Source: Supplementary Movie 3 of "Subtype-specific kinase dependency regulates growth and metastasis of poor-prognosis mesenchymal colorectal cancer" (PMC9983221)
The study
The authors compare molecular subtypes of human colorectal cancer using cell lines, organoids and mouse models, and test what individual kinases do in them. One of these is PAK2 (p21-activated kinase 2), which acts downstream of the Rho GTPases RAC and CDC42 and has a known link to the actin cytoskeleton.

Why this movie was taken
It compares live MDST8 cells, a line of the mesenchymal subtype (CMS4), with and without PAK2. Left panel: wild type (WT). Right panel: PAK2 knock-out (KO), made with CRISPR-Cas9. Green is Lifeact-GFP, which labels actin filaments; magenta is paxillin-mCherry, which marks focal adhesions; overlap looks white. Imaging is TIRF (60x oil objective), so only the part of the cell close to the glass is seen. One frame every 30 s; the printed clock (min:s) runs from 00:00 to 62:30. No scale bar is visible in the frames supplied.

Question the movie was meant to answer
Do the organisation and movement of actin, and the position of focal adhesions, differ between cells with and without PAK2, and if so how?

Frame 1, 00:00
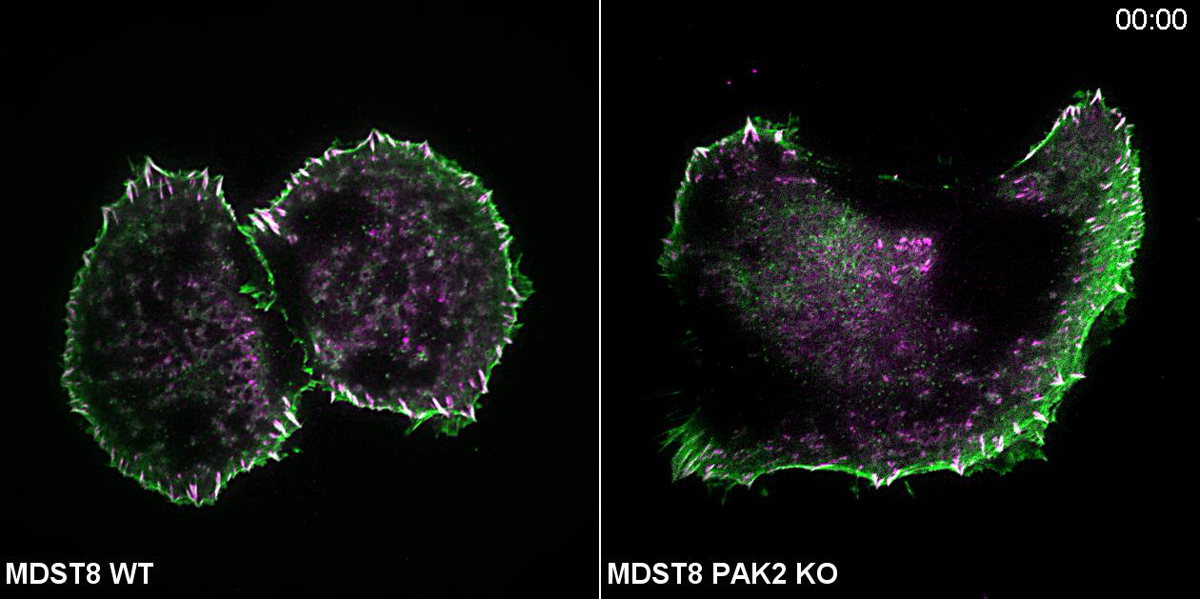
MDST8 cells grip the glass through focal adhesions, where paxillin is recruited to clustered integrins and linked to actin filaments. In migrating cells generally, RAC and CDC42 drive actin assembly that pushes the edge outward, while myosin pulls on filaments anchored at adhesions; adhesions must form, mature and disassemble for the cell to move. PAK kinases act between these GTPases and the cytoskeleton, tuning filament turnover, contractility and adhesion turnover, so removing PAK2 tests whether it sets how far actin and adhesions extend and how fast they remodel.

At the start, the two touching wild-type cells are compact and rounded. Each confines actin to a thin rim, with short, radially pointed paxillin adhesions along the free edge, as if tension pulls inward evenly; paxillin beneath the centre is only faint and mottled.

The knock-out cell is more spread and crescent-shaped. A broad actin band with many filament bundles lines its convex side, and adhesions lie both at the edge and further inside, including a paxillin cluster beneath the body. Actin arcs curve inward between adhesions on one margin, suggesting that it still pulls on its anchors. Dark interior areas may be membrane lifted beyond TIRF reach. One frame of so few cells cannot show dynamics or establish a PAK2 effect.

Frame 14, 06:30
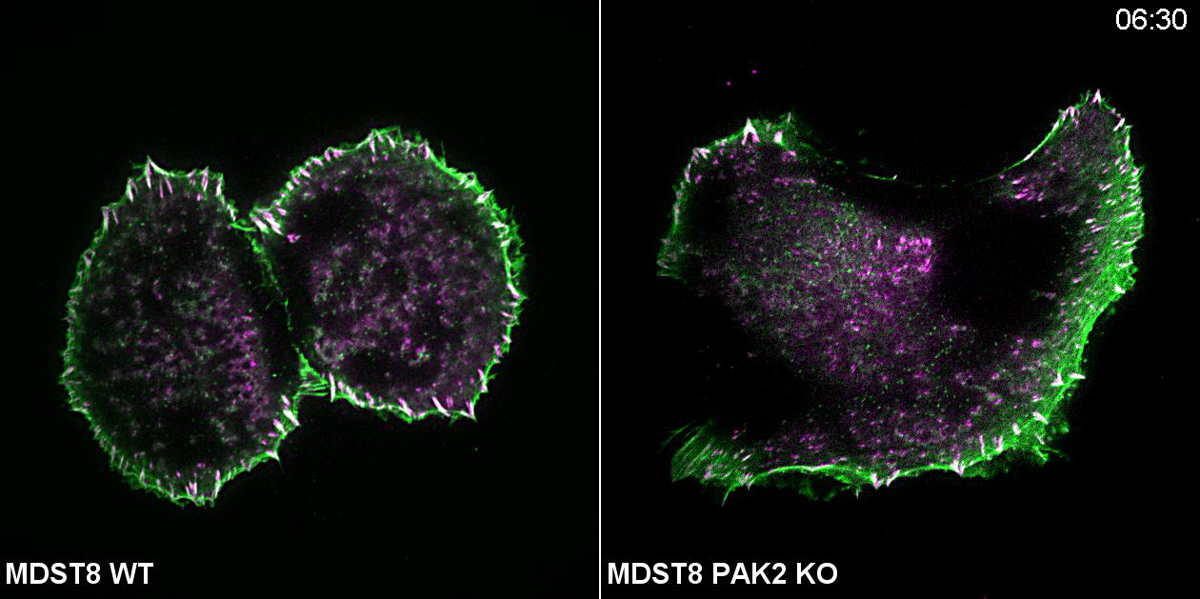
Over these six and a half minutes both genotypes remodel actin quickly at the edge while most adhesions hold, so neither travels. In the wild-type cells, the peripheral paxillin adhesions keep their places, including a strong cluster at the right-hand cell's upper corner, beside its neighbour. Short actin spikes and small ruffles come and go between these anchors within a minute or two. Where the two cells meet, an early ruffle collapses within about three minutes and actin reappears elsewhere along the contact, ending as a small fan of filaments at its lower end. This looks like protrusion that fails to become stable new adhesion, probably because tension or retraction wins.

The knock-out cell keeps its broad convex actin band and the paxillin cluster beneath its body. At its lower-right margin, a ruffle present at the start is withdrawn by about 02:30 and another has spread by 06:30, with only weak paxillin at its spikes. The edge can therefore still assemble and withdraw actin without PAK2. At the outer end of the lower-left fan, paxillin falls by about half while most of the actin stays, so adhesions are already disassembling there.

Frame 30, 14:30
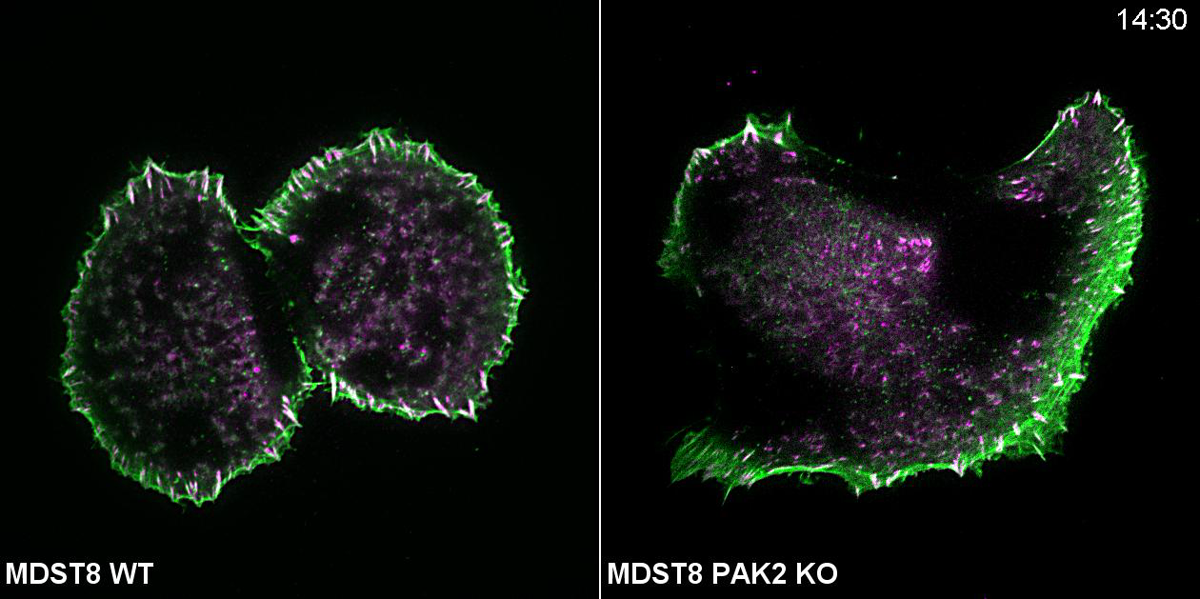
The two genotypes keep the actin layouts they began with, but adhesions now change locally in both. The wild-type cells hold their outline: most peripheral paxillin adhesions stay in place, while spikes and small ruffles on the right-hand cell's free edge vanish within a minute or two. The exception is that cell's upper corner, beside its neighbour. From about 10:00 its strong adhesion cluster disassembles, keeping under 60% of its first paxillin signal by 14:30 although its actin hardly changes. Along the contact, actin thins in the middle and persists mainly at both ends.

The knock-out cell keeps its wide convex band and central paxillin cluster. At its lower-right corner, spikes left by collapsing ruffles gather paxillin and become narrow radial adhesions in front of the older ones, visible from about 08:30. New anchors forming ahead while old ones persist would explain why many adhesions lie well behind the edge. The lower-left fan does the opposite, falling to about 60% of its paxillin with its actin nearly intact. Actin along the concave side breaks up and almost disappears, either by disassembly or by lifting beyond TIRF reach.

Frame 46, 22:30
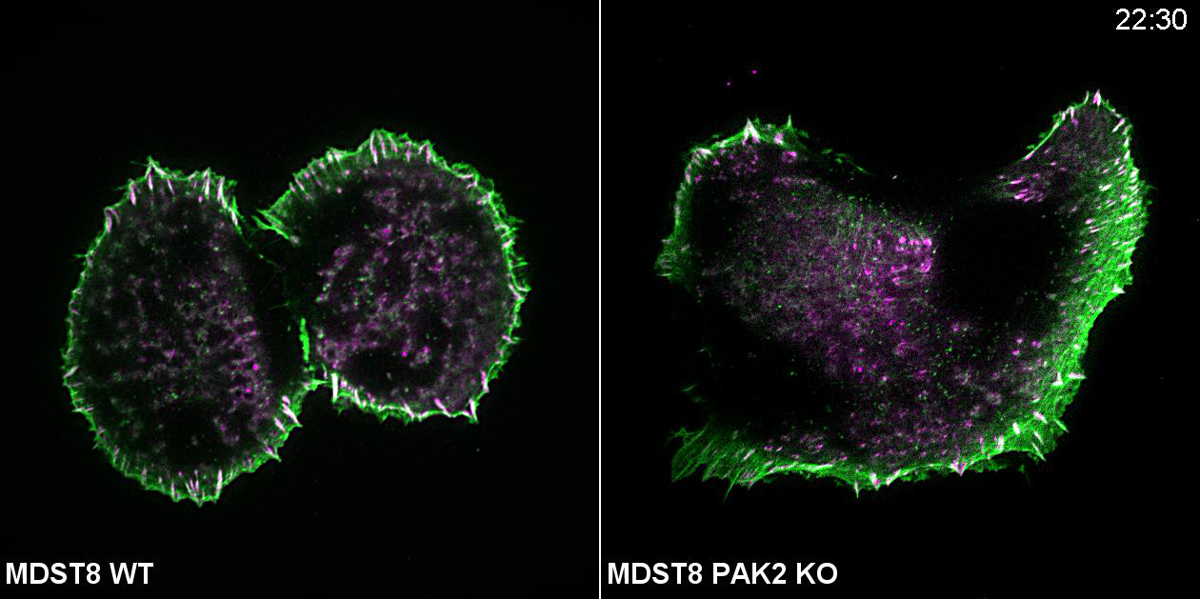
The right-hand wild-type cell loosens its grip at the upper corner before that corner moves. The adhesion cluster there keeps only about 30% of its first paxillin signal by 22:30, while most of its actin remains and the outline holds. Bleaching cannot explain this, because the other peripheral adhesions dim far less. An isolated paxillin spot set slightly inward outlasts the cluster and weakens only late. Elsewhere ruffles on the free edge still flare and collapse within a minute or two between adhesions that keep their places. At the lower end of the contact, scattered actin consolidates by about 18:30 into a continuous bar. No paxillin accumulates along the bar, so it is probably junctional or cortical actin rather than a matrix adhesion.

The knock-out cell keeps its deep convex band, with elongated adhesions spread through it, and its central paxillin cluster. Its lower-left fan also loses adhesions first, down to about a third of its paxillin with roughly two thirds of its actin left. Small actin patches return along the concave margin near its left arm, so that edge can still assemble actin.

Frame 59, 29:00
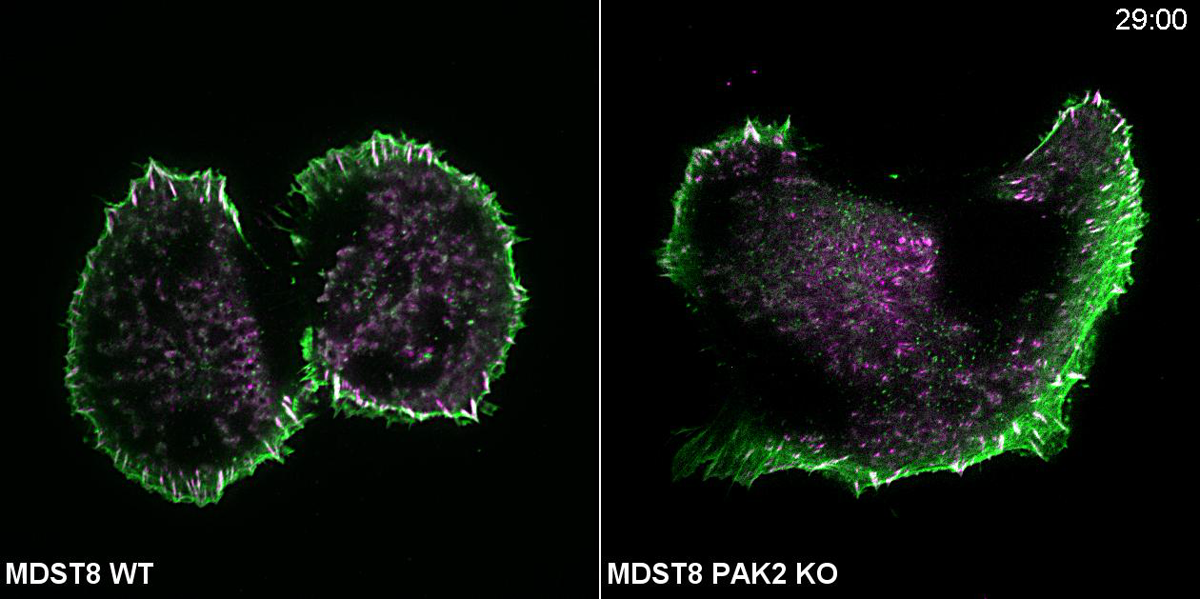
The wild-type pair is now partly losing its shared border: the right-hand cell pulls its upper corner back from its neighbour, mostly between about 24:30 and 28:00. The corner's actin rim withdraws and breaks into thin strands spanning the gap, probably retraction fibres or remnants of contact. This corner had strong adhesions at the start; their paxillin had halved by about 16:00, and the actin halves only about ten minutes later. That order suggests disassembly of the anchors let inward tension win, while the well-anchored free edges hold. The isolated inner paxillin spot remains and now sits at the end of the strands. Further down that cell's neighbour-facing side, paxillin lines up as a row of spots behind the actin. At the lower end, the actin bar broadens and becomes ragged, still without clear paxillin.

The knock-out cell keeps its deep actin band, internal adhesions and central paxillin cluster. Its lower-right corner again fills with actin between strong adhesions and bulges slightly, a local advance rather than migration. Adhesions at the left arm's outer tip strengthen, while the lower-left fan, now poor in paxillin, starts to lose its actin as well.

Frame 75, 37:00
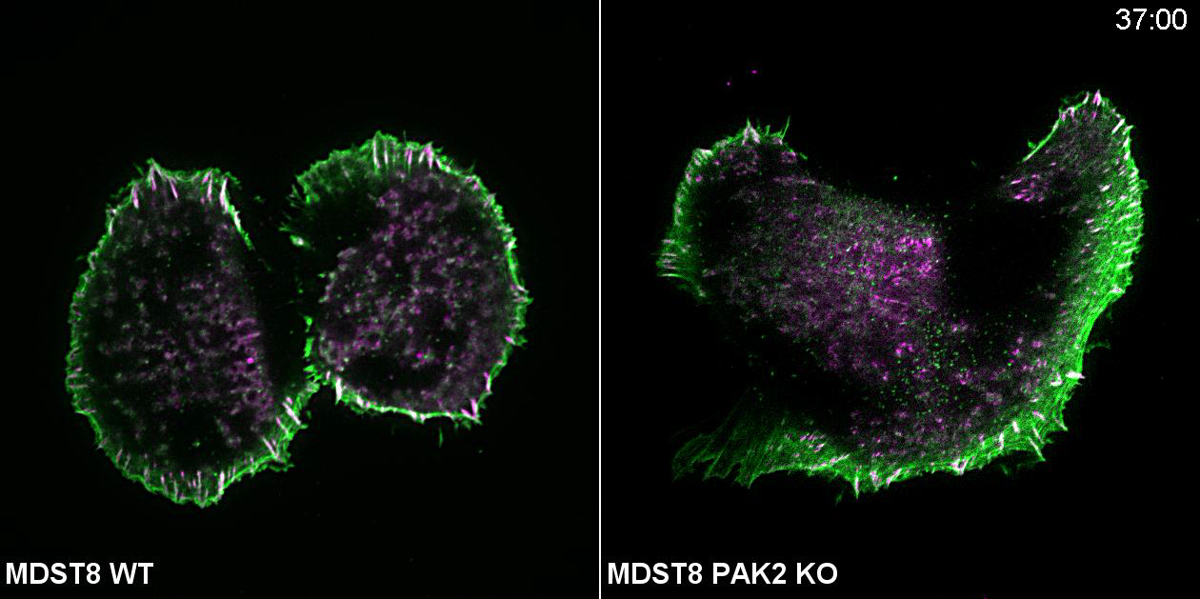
The knock-out cell's latest local advance fails: its lower-right corner, full of actin until about 30:30, draws back over the next few minutes into concave scallops between pointed tips, as earlier ruffles there did. The strong paxillin adhesions stay put, so the membrane and actin between them are retracting, probably under contractile tension, while the anchors hold. PAK2 loss therefore abolishes neither retraction nor inward pull here. The deep actin band and its internal adhesions persist. The central paxillin cluster gains fine streaks beside it, and the left arm's tip adhesions keep strengthening, so adhesions are being rearranged as well as held.

In the wild-type pair, the upper gap stays open and the lower actin bar shrinks to a thin, broken remnant, mostly after 33:00, so the contact weakens further. The retracted corner still holds one isolated paxillin spot capped with actin, a likely residual anchor. Behind this corner, the mottled ventral paxillin goes on thinning, through either disassembly or membrane lifting out of TIRF reach. The free-edge adhesions remain in place.

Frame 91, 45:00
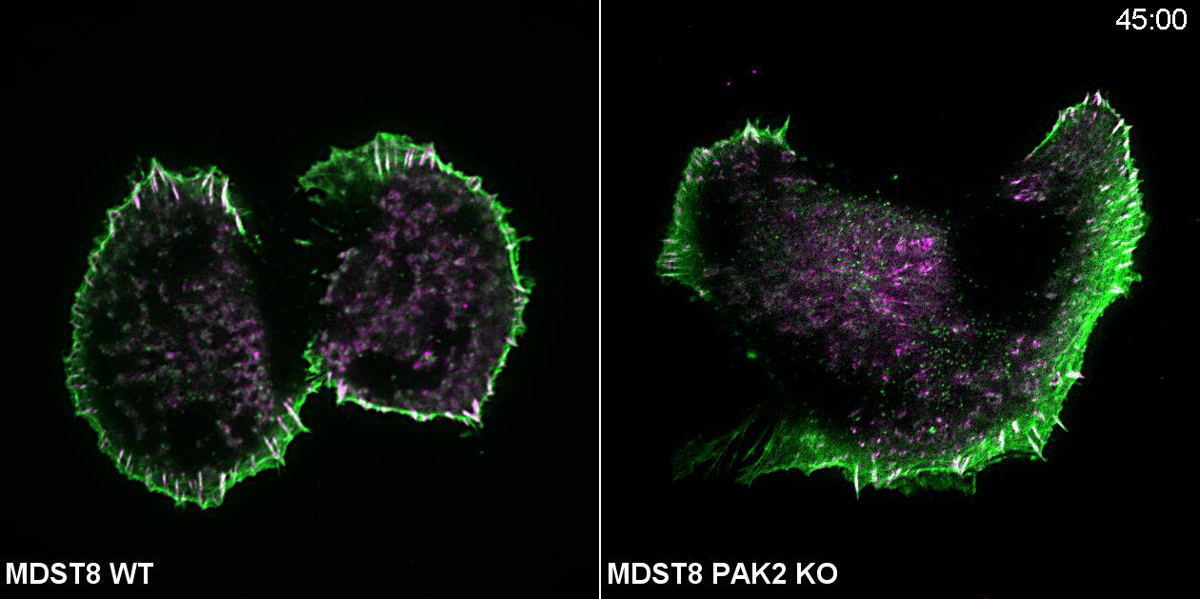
The wild-type upper gap stays open while the lower contact fluctuates and the free-edge adhesions hold. The right-hand cell's withdrawn upper corner loses most of its ragged strands by about 42:30 and ends as a smoother actin-rich lobe, consistent with remnants of contact detaching and the cortex closing behind them. The isolated paxillin spot below the lobe dims with its actin, through partial disassembly or lifting. The lower actin bar recovers by about 41:00, turns spiky, then shrinks by 45:00 to a stub where the cells still meet. The left-hand cell's facing line also shortens, leaving mainly its paxillin-anchored part. Ruffles on the right-hand cell's free edge flare and collapse without advancing it.

The knock-out cell keeps its deep band and internal adhesions, but its lower-left fan thins into separate strands. That fan had already lost most of its paxillin, so actin there is probably being dismantled or pulled away after its anchors went, though lifting beyond TIRF reach could add to the loss. By 45:00, a thin ruffle projects beyond the lower margin, with only spikes and no strong adhesions within it. PAK2 loss therefore does not freeze actin; it is still remodelled at the edges.

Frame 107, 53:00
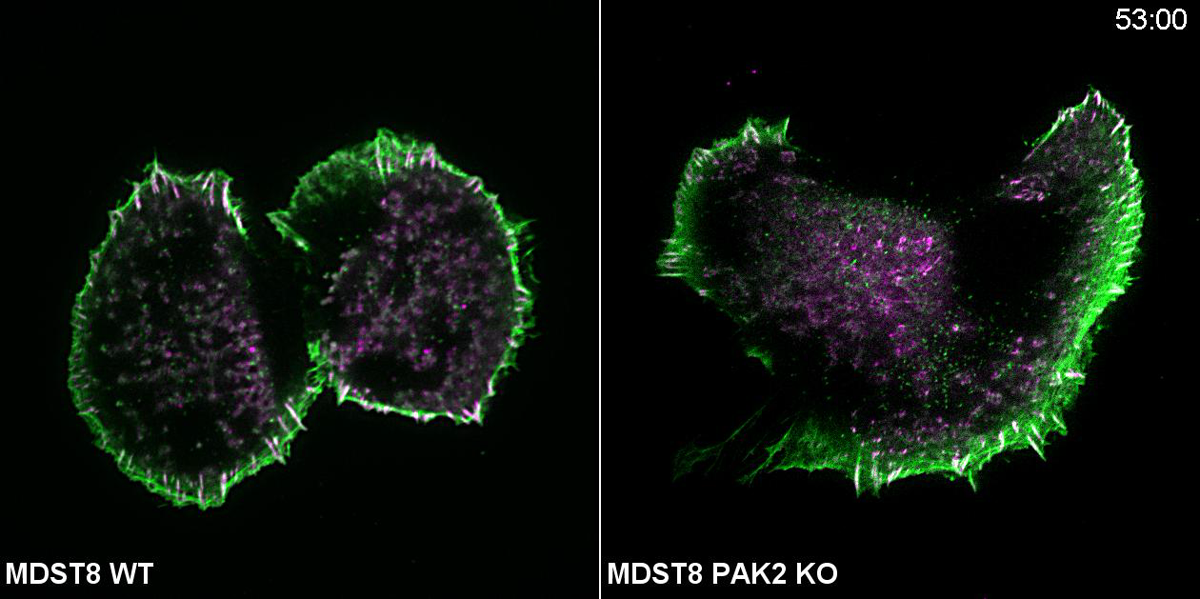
The right-hand wild-type cell regains part of its lost border. Its actin-rich upper corner spreads back toward the neighbour within about two and a half minutes, and by 47:30 it forms a pointed tip that is still there at 53:00. Bright paxillin returns at the tip's base, at the same place on the glass as the isolated spot seen earlier, so the re-extension probably leans on a surviving or reused adhesion; the tip itself has only weak paxillin. A dotted line of actin flashes along the contact at 46:30 and fades by 49:00, probably a brief cortical or junctional reassembly, while the lower stub regrows into a spiky patch. The free-edge adhesions barely shift.

In the knock-out cell, the thin lower ruffle is withdrawn by about 49:00, but one spike it leaves behind persists and gathers paxillin from about 50:00, becoming a new adhesion-tipped point. Membrane without adhesions is pulled in, whereas a spike that anchors stays. The lower-left fan separates further from its outermost strands, and a thin actin edge appears along the lower side of the left arm. The deep actin band and internal adhesions persist, so actin distribution still separates these cells more clearly than edge turnover does.

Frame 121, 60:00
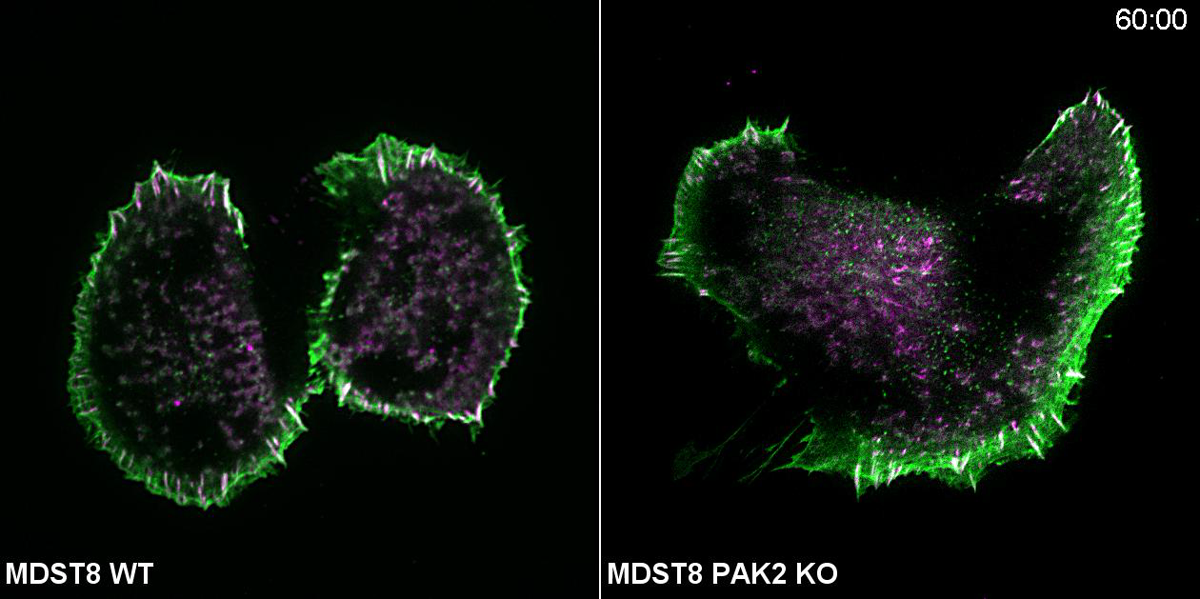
The right-hand wild-type cell loses its re-extended corner again and settles on a new edge further back. Between about 54:00 and 57:30 the pointed tip splits from the actin lobe and its actin disappears, while the lobe frays and withdraws toward the strongly anchored free edge. The spot at the tip's base goes within the same minutes, and faint paxillin streaks stay behind in the gap; unlike the first retraction, the actin link or membrane probably gave way before the weak adhesions had gone. Below, at about 55:00–56:00, a line of actin spots forms along the neighbour-facing side, outside the row of paxillin spots that has lined this side for half an hour. By about 58:00 this line has drawn back onto the row, making a nearly continuous, spiky rim by 60:00. The edge thus retracts until it reaches existing adhesions; the lower end still touches.

The knock-out cell keeps its deep actin band and internal adhesions. Ruffles again flare and collapse between the held points of its lower margin, while the paxillin-poor lower-left fan shortens, probably by continued slow retraction. PAK2 loss still appears as a difference in actin depth, not in whether edges remodel.

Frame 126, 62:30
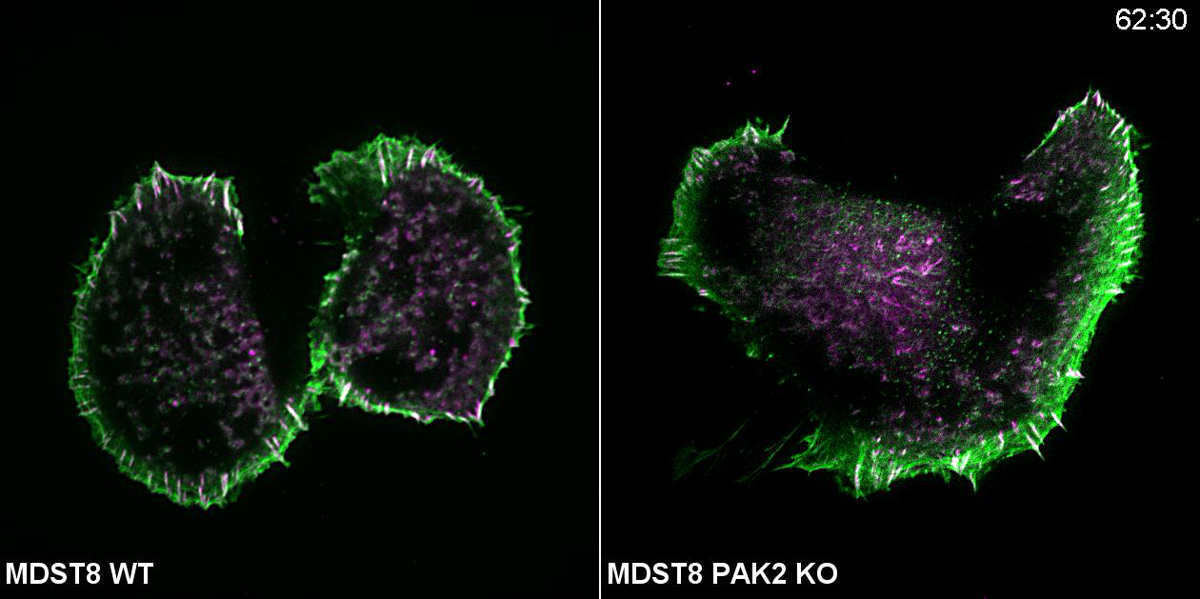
The right-hand wild-type cell stabilises after losing its corner. Its frayed upper lobe re-forms a small fan of fine radial filaments directed toward the neighbour, mostly by 61:30, while the rim below stays on its row of paxillin spots and sends thin spikes into the gap. Strong paxillin adhesions stay at the fan's base rather than its tip, so this is probably renewed actin assembly not yet anchored. A ruffle along the cell's lower edge flares at about 60:30–61:00 and collapses within a minute or so, and the lower contact holds.

The knock-out cell changes little, keeping its deep actin band and internal adhesions; a small ruffle spreads around the long adhesions at its lower margin.

Over the hour, then, wild-type cells confine actin and strong adhesions to a thin periphery, whereas in the PAK2-deficient cell strong adhesions along the convex side lie about twice as far behind the edge. PAK2 sits in focal adhesions in HeLa cells [PMC6868145], so it could limit this zone through adhesion turnover, but the movie does not show how. Both genotypes keep remodelling edges without travelling; three cells, different from the start, cannot establish cause or a turnover-rate difference.

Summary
MDST8 cells grip the glass through paxillin adhesions coupled to actin. Across 62:30, most edge adhesions held while actin between them assembled and withdrew, so neither genotype travelled. The wild-type cells kept thin actin rims with short, radial adhesions, and their ruffles collapsed within a minute or two. Their shared border was less stable. A strong adhesion cluster at the right-hand cell's upper corner disassembled from about 10:00, and the corner retracted at 24:30–28:00. It re-extended by 47:30 over a remaining paxillin spot and withdrew again at 54:00–57:30. The neighbour-facing edge then settled onto an existing row of paxillin spots, and contact remained only at the lower end.

The knock-out cell kept a deep actin band with adhesions spread through it. Ruffles at its lower margin repeatedly collapsed into scallops, but some spikes gathered paxillin and stayed as new adhesions. Its lower-left fan lost its adhesions first, half of their paxillin by about 18:30, then its actin. Protrusion and retraction therefore continue without PAK2, probably as a balance between filament assembly and contractile tension.

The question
Partly. Actin organisation and adhesion position differ clearly in these cells. Strong adhesions along the knock-out's convex side lie about twice as far behind the edge as in wild type, and actin stays dense much further inward, from 00:00 to 62:30. One late exception is the right-hand wild-type cell's upper lobe, which is also deep in actin (37:00, 62:30). In the companion movie of Hutu-80, another cell line, the knock-out cell is also larger and has adhesions further from its edge, which supports the position difference. Movement is not resolved: about 78% of wild-type and 88% of knock-out adhesion area is still occupied after 20 minutes, and both edges fluctuate without advancing, too small a difference to read from three cells. In other cells PAK2 localises to focal adhesions [PMC6868145] and is reported to phosphorylate paxillin [PMC11676821], so a role in restricting adhesions to the edge fits. But there is only one knock-out cell here, it has a different shape and no neighbour, and there is no rescue.

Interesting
In both genotypes a region lost paxillin roughly ten minutes before its actin: the wild-type corner and the knock-out's lower-left fan. Adhesion disassembly may license retraction, and PAK2 is not needed for that order. Confidence in the order is moderate, in the cause low. Traction imaging, with adhesion turnover blocked by FAK inhibition, would test it.

Small Lifeact puncta, mostly without paxillin, become more numerous between the knock-out's central paxillin and its lower-right band by 37:00, but not beneath the rest of the body. They could be endocytic actin or podosome-like cores. I am fairly sure of the local increase but not of their identity. Clathrin, cortactin and TKS5 markers, with a gelatin degradation assay, would separate these.

The knock-out's central paxillin changes from a compact cluster of spots (00:00) to a broader area with fine streaks (37:00, 62:30). This could be maturation towards fibrillar adhesions, or membrane settling closer to the glass. Confidence is moderate; tensin-1 and fibronectin staining, plus a membrane marker in TIRF, would test it.

